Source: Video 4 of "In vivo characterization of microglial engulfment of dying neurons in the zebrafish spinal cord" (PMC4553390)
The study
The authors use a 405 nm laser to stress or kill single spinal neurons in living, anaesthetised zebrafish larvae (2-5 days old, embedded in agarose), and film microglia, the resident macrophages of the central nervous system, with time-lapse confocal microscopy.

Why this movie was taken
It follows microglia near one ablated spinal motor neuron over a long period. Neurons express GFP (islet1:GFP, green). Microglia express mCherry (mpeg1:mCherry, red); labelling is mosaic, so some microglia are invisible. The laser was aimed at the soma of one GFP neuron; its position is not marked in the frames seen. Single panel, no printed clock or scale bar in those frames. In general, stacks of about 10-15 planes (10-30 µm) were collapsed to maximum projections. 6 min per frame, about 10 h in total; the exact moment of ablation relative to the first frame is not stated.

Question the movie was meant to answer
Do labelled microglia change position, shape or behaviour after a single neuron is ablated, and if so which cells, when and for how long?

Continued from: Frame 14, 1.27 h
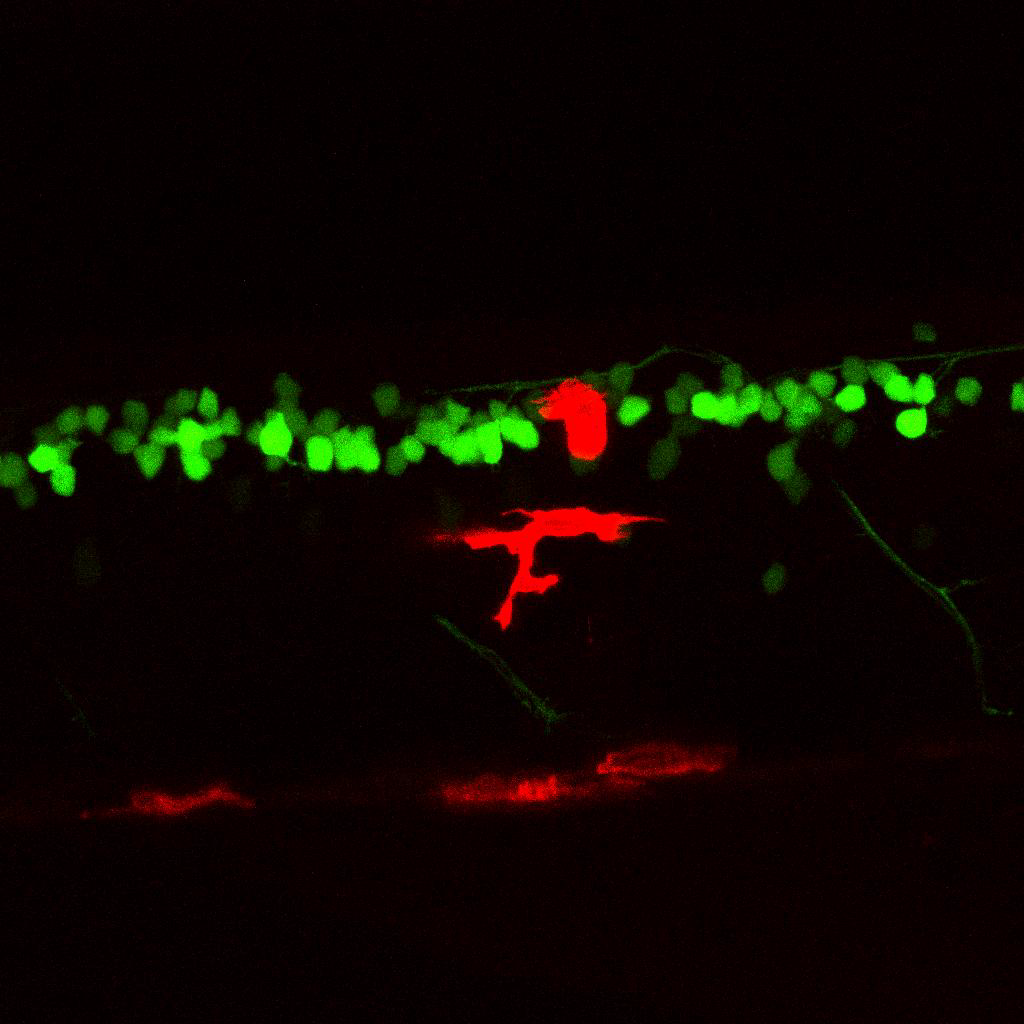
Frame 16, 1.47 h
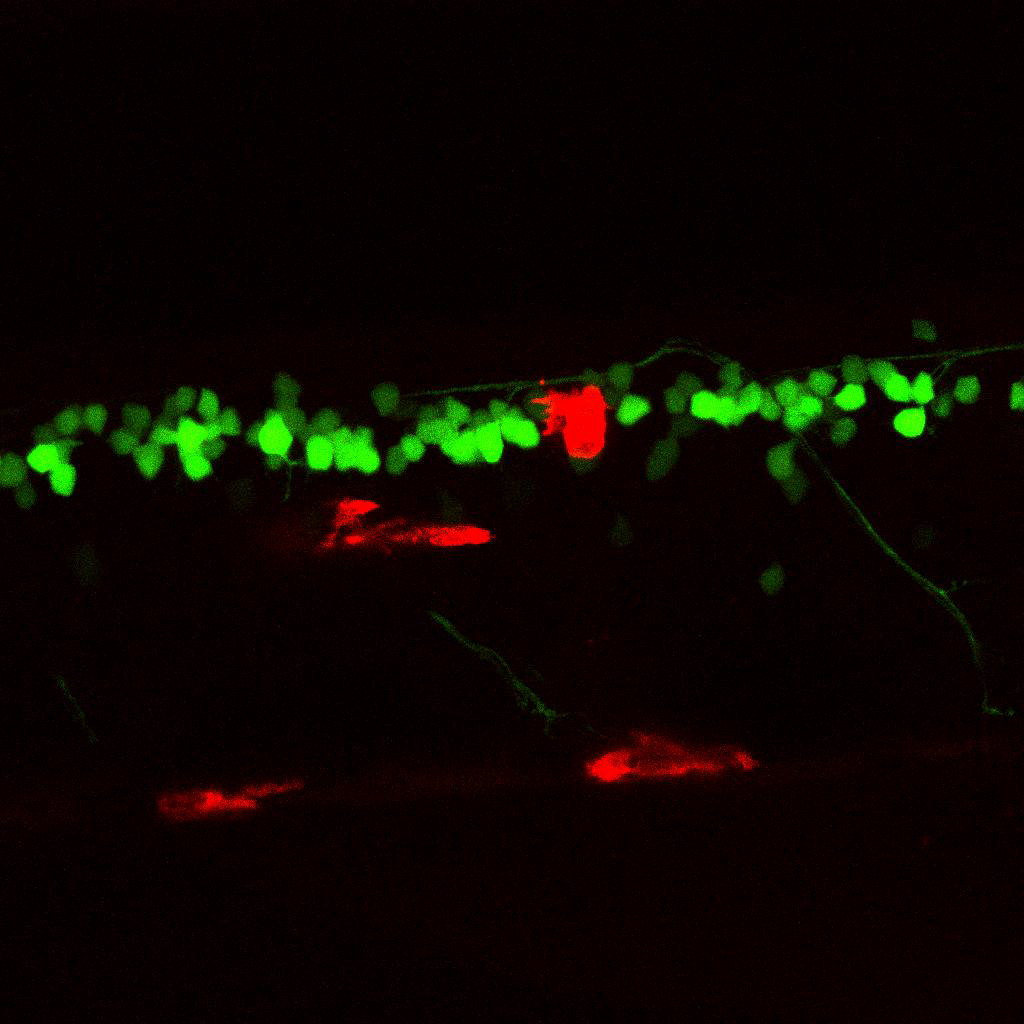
The recruited microglial cell stays at the injury while the newcomer turns round and leaves, so the lasting response is still confined to one labelled cell. The recruited cell keeps its rounded body in the gap and reshapes its fan into a ragged, spiky edge facing the nearest somata and the overlying neurite. This is probably local actin-driven probing. Those neurons keep their remaining GFP, and no cargo is discernible inside the cell.

The newcomer withdraws its forked arm within six minutes and reverses: the end nearest its entry side becomes the front and advances more than three soma widths back the way it came. That front then slows and splits into lobes, one tilted toward intact somata, while the spiky rear, formerly the leading end, is pulled in and smooths. It goes back with no contact with the gap, which makes patrol more likely than recruitment, although a failed or blocked approach to an occupied site would look alike. Its departure exposes an intact dim GFP body that it had covered, so that neuron was not engulfed.

On the distant track, the arriving cell now overlaps its stationary neighbour so closely that the two cannot be separated; contact is possible, fusion is not shown. The third glides on behind.

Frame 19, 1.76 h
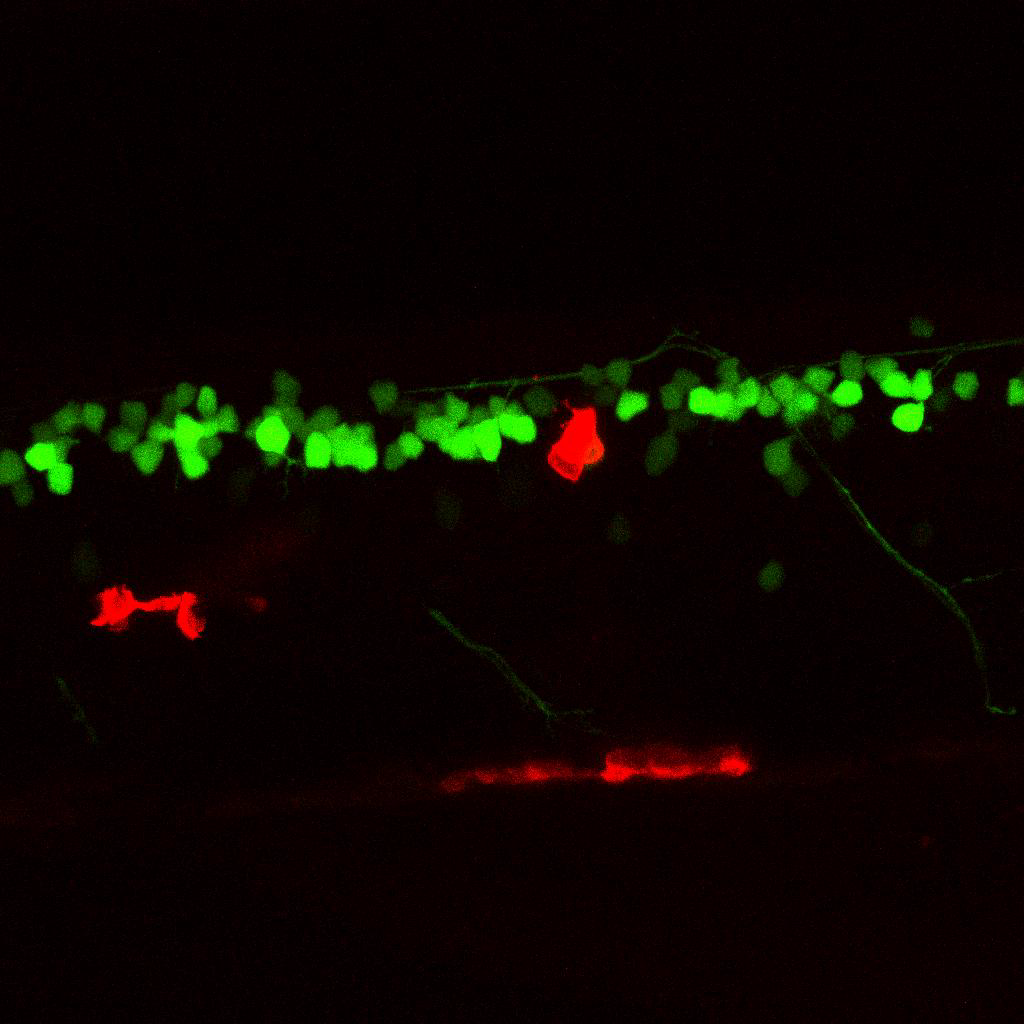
The recruited microglial cell is beginning to shift its body within the injury, about 1.7 hours after the neurons lost their GFP. It first withdraws most of the ragged fan facing the nearest somata, then sends a forked process away from the row. Within the next six minutes that side broadens into a lobed front, while the part in the gap tapers, as expected when a cell pulls its rear forward. A rounded dark space is clearer inside it before this shift, strengthening the case for a vacuole or phagosome, though its contents are unknown. The front now overlaps the faint GFP body below the gap. This could be engulfment, but overlap misled me here before.

The newcomer fades, probably by leaving the imaged depth. A two-lobed cell then appears farther from the gap and the row, most likely the same cell, which supports patrol.

On the distant track, the trailing cell races forward about eight soma widths in six minutes, then stops end to end with the stationary one.

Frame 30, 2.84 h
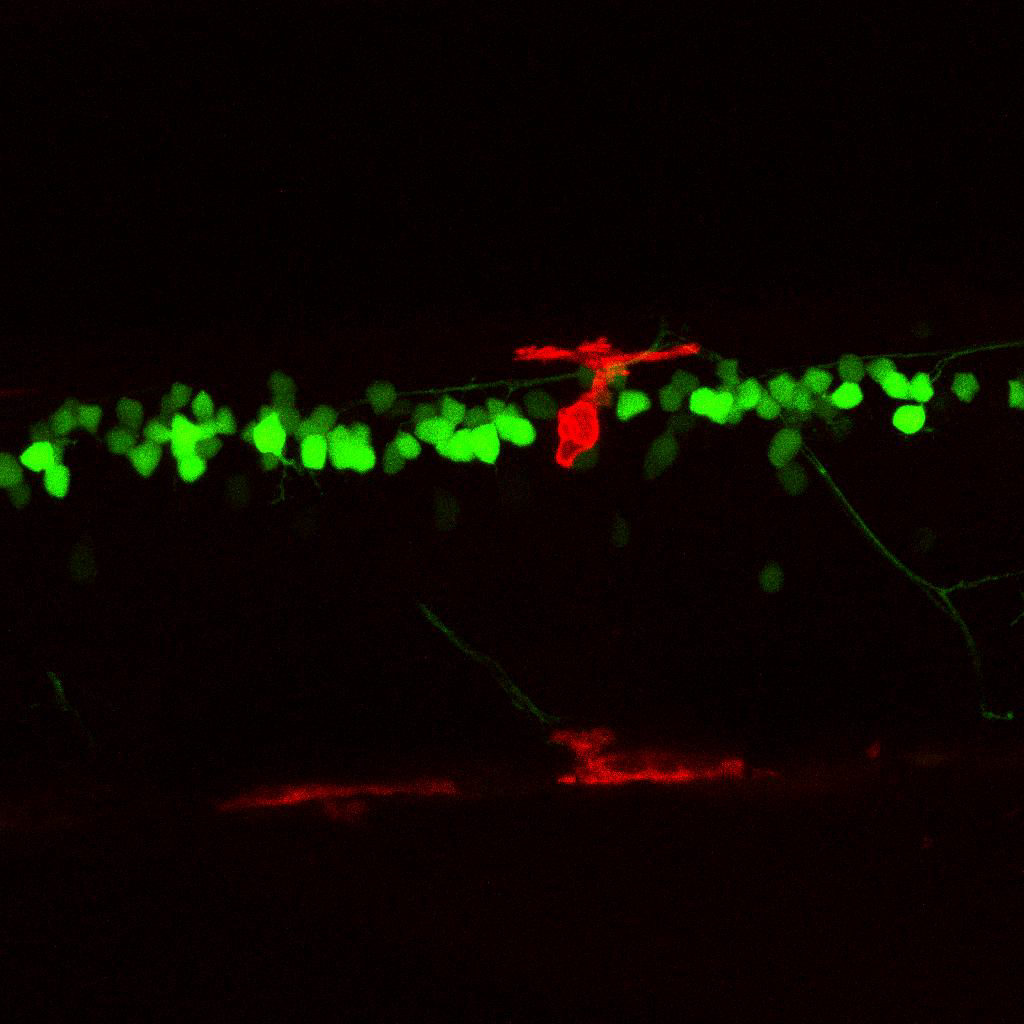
The recruited microglial cell is switching from a compact phagocyte-like form to a branched one while its body stays anchored in the injury. It first sends a forked process toward the axon side and pulls it back. It then pushes a stalk across the row, on the side away from the motor axons, and at about the same time touches an adjacent soma with a thin process for 6-12 minutes. The stalk spreads into thin arms that partly retract and then regrow along the overlying neurite, spanning about six somata. This suggests resumed surveillance, or a search for debris along the neurite.

As its mCherry becomes less saturated, rounded dark compartments with bright rims appear: one in a lobe at about 2.0 h, and two at 2.45-2.75 h, in separate lobes. They could be phagosomes or large vacuoles, but they carry no GFP to identify the cargo. The faint GFP body below the gap is visible beside the cell again, so overlap, not engulfment, explains my last sighting. Neighbouring somata persist.

The newcomer compacts and then leaves view. Another elongated cell appears briefly far along the row without approaching. On the distant track, the trailing cell backs away from its neighbour, so their contact was transient; the neighbour later raises a lobe toward an axon tip.

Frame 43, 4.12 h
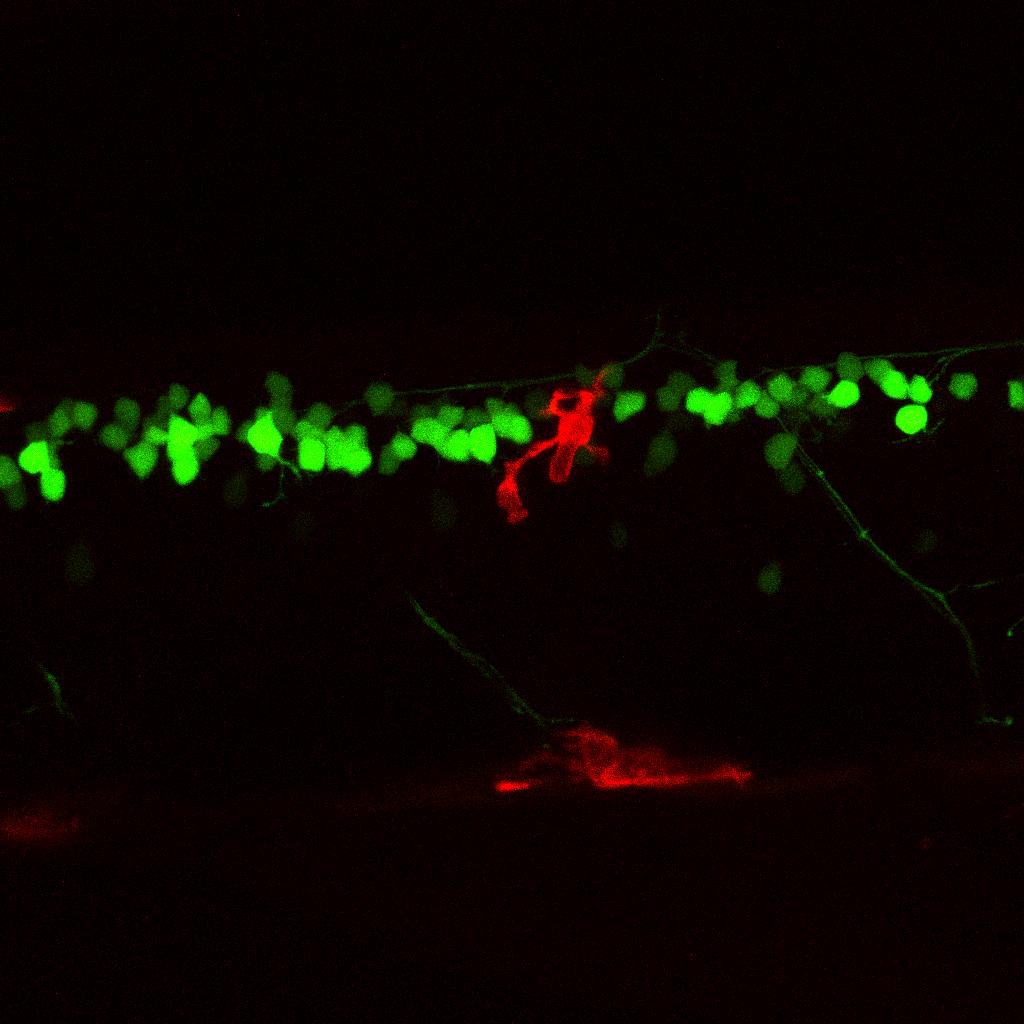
The recruited microglial cell is now surveying from the injury: its body stays in the gap while its processes are rebuilt from one side to another. The arms along the overlying neurite last to just over 3 h, shrink to a thin stalk by about 3.5 h, regrow a small foot there at 3.6-4.0 h, then retract again, leaving the neurite intact; exploratory contact is likelier than debris clearance. Meanwhile the cell sends branches toward the axon side. One curves toward a dim GFP neuron and withdraws within about half an hour; another forks beside intact somata, then lengthens into a thin stalk with a swollen tip, several soma widths out. Such turnover suggests searching without one persistent attractant.

One dim, bright-rimmed compartment sits in a lobe on a short neck and lasts to 4.1 h, consistent with a slowly processed phagosome. However, a second ring of similar look at 3.3 h opens into one of the branches within 6-12 minutes, so some rings are hollow or flattened protrusions, and the lasting one could be too. Neighbouring somata persist.

On the distant track, the cell at the axon tip ruffles in place while others glide past or away. About four hours after GFP loss, only one labelled cell is still engaged.

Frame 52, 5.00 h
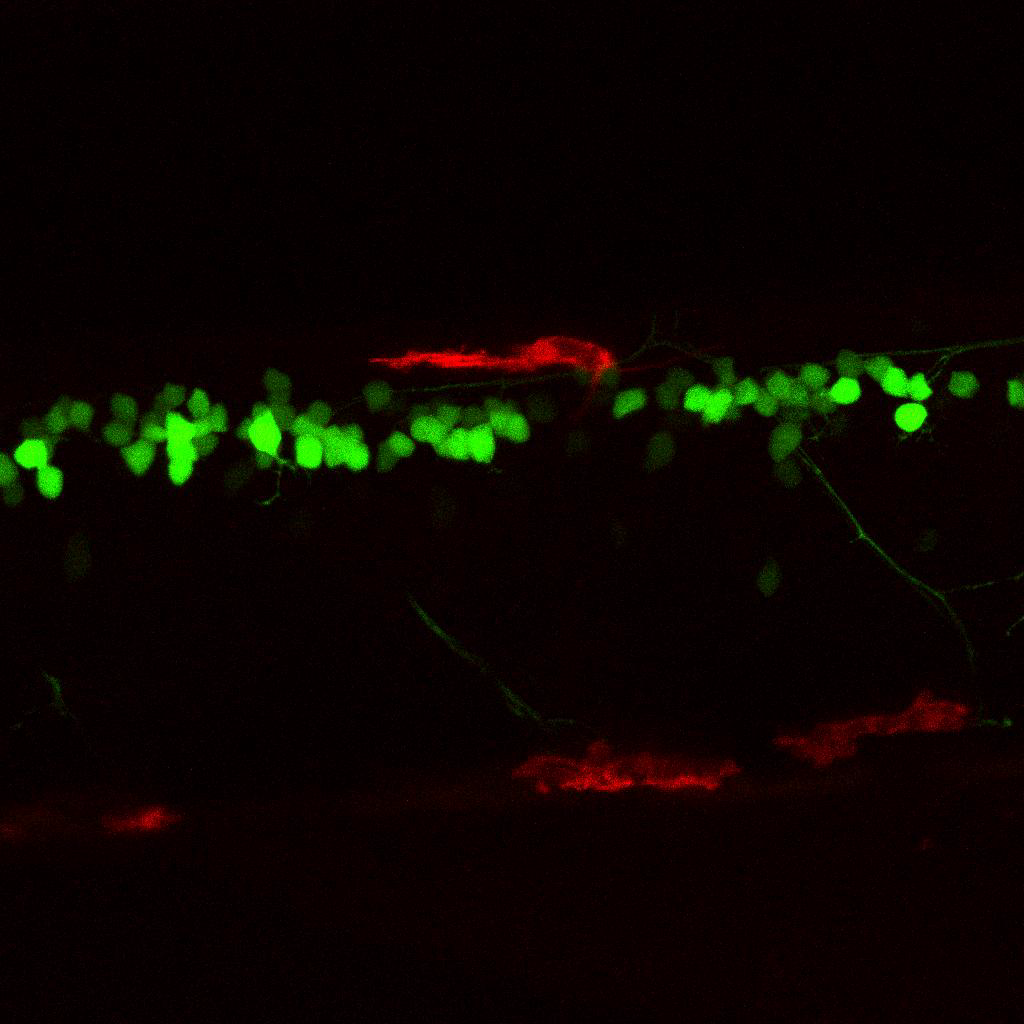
The recruited microglial cell is leaving the injury after about four and a half hours there. Until 4.5 h it still anchors its body in the gap, growing two branches toward the motor-axon side while briefly pushing a process across the row. By 4.7 h the branches have withdrawn and an arm runs along the overlying neurite. The body then follows through the row, and the cell stretches mainly the opposite way, leaving a fading tail in the gap: it tests one direction, then migrates the other. A weakening local signal or completed clearance could explain this release, but neither is measured.

The vacated gap regains no GFP, arguing against a soma merely hidden by the microglial cell. The faint body below and neighbouring somata survive. Any phagosome probably travels with the cell, but I cannot trace one reliably.

On the distant track, another cell arrives near a second axon's end; none replaces the departing cell at the injury.

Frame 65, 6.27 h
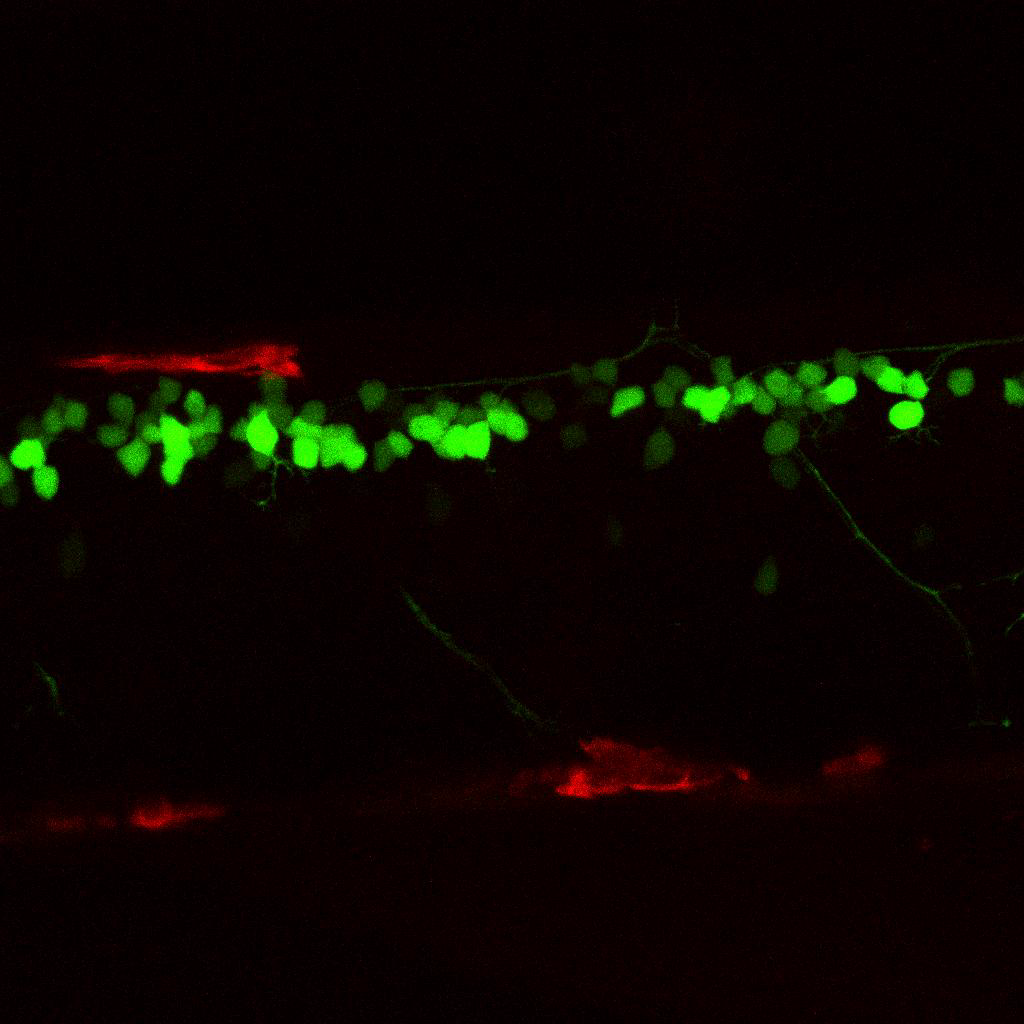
The recruited microglial cell completes its departure and migrates along the side of the row away from the motor axons, so its contact with the injury ends about five hours after the GFP loss. The exit is hesitant at first: at 5.2 h its front pulls back slightly and a rear lobe still sits over dim somata at the gap's edge. By 5.4 h that rear has let go. The cell then alternately shortens and stretches, moving roughly ten soma widths by 6.3 h. Without a visible target, resumed patrol is likely, though another cue is possible.

A rounded dark compartment in its trailing end at 5.4-5.7 h could be a phagosome carried away, but a fold would look similar. The neurite it passes and the nearby somata remain intact, and no bright soma returns to the gap, consistent with neuron loss.

No labelled cell replaces it. Cells on the distant track mostly ruffle or shuttle locally, so the visible response appears to be over, although unlabelled microglia could remain.

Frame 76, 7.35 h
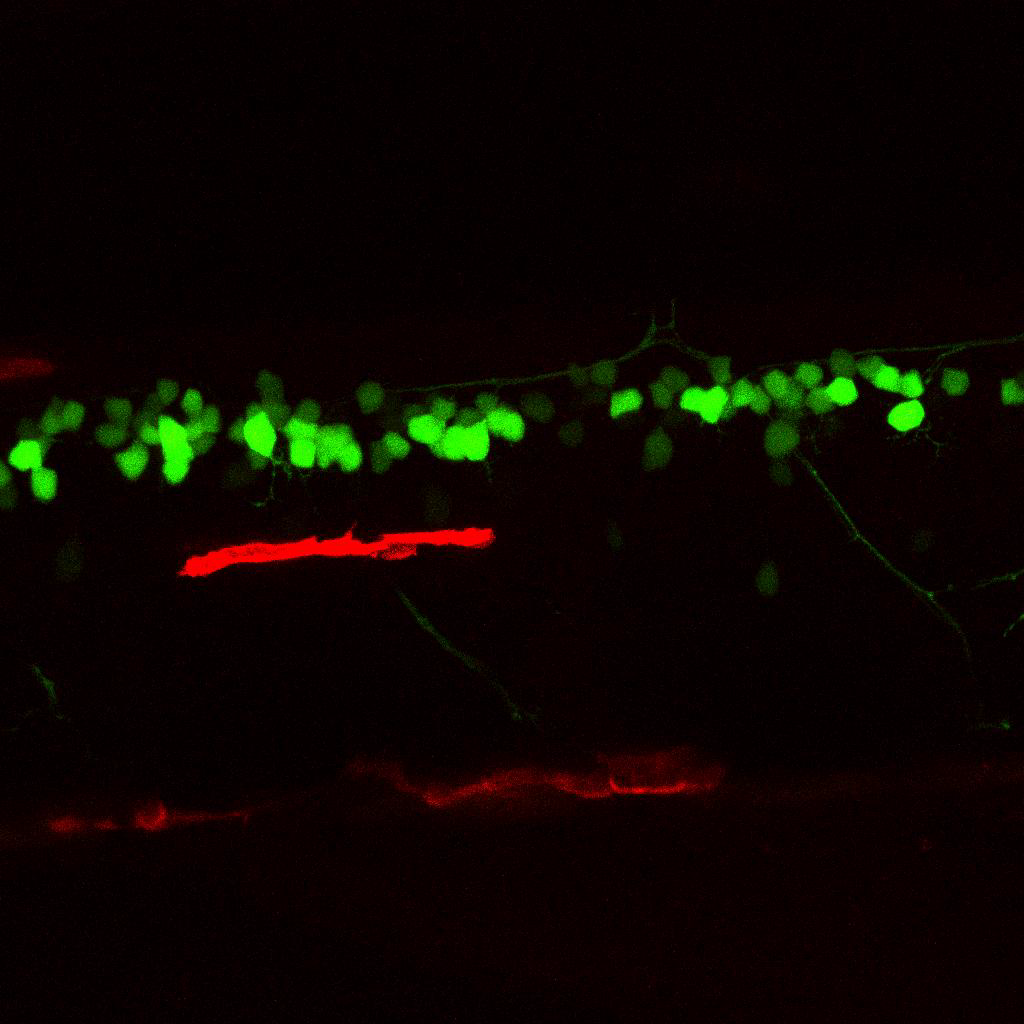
The recruited microglial cell now patrols away from the injury. For about half an hour it stays along the side of the row opposite the motor axons, stretching and shortening with little net travel. After about 7.0 h it moves off quickly, and by 7.35 h only its end remains in view. It has shown no turn back so far, so the gap no longer seems to hold it.

A different mCherry-positive cell enters on the motor-axon side while the first is still visible. It hesitates at 6.9-7.0 h, then its front advances about five soma widths every 12 minutes and its rear follows, leaving it thin and straight with a few short side spikes. It is heading along the row toward the level of the gap, but still below the somata. A late signal is possible, yet the first newcomer took a similar course and turned back without entering, so patrol along a tissue track is likelier.

The gap regains no bright soma and its neighbours persist. On the distant track, cells only reshape and stretch toward each other.

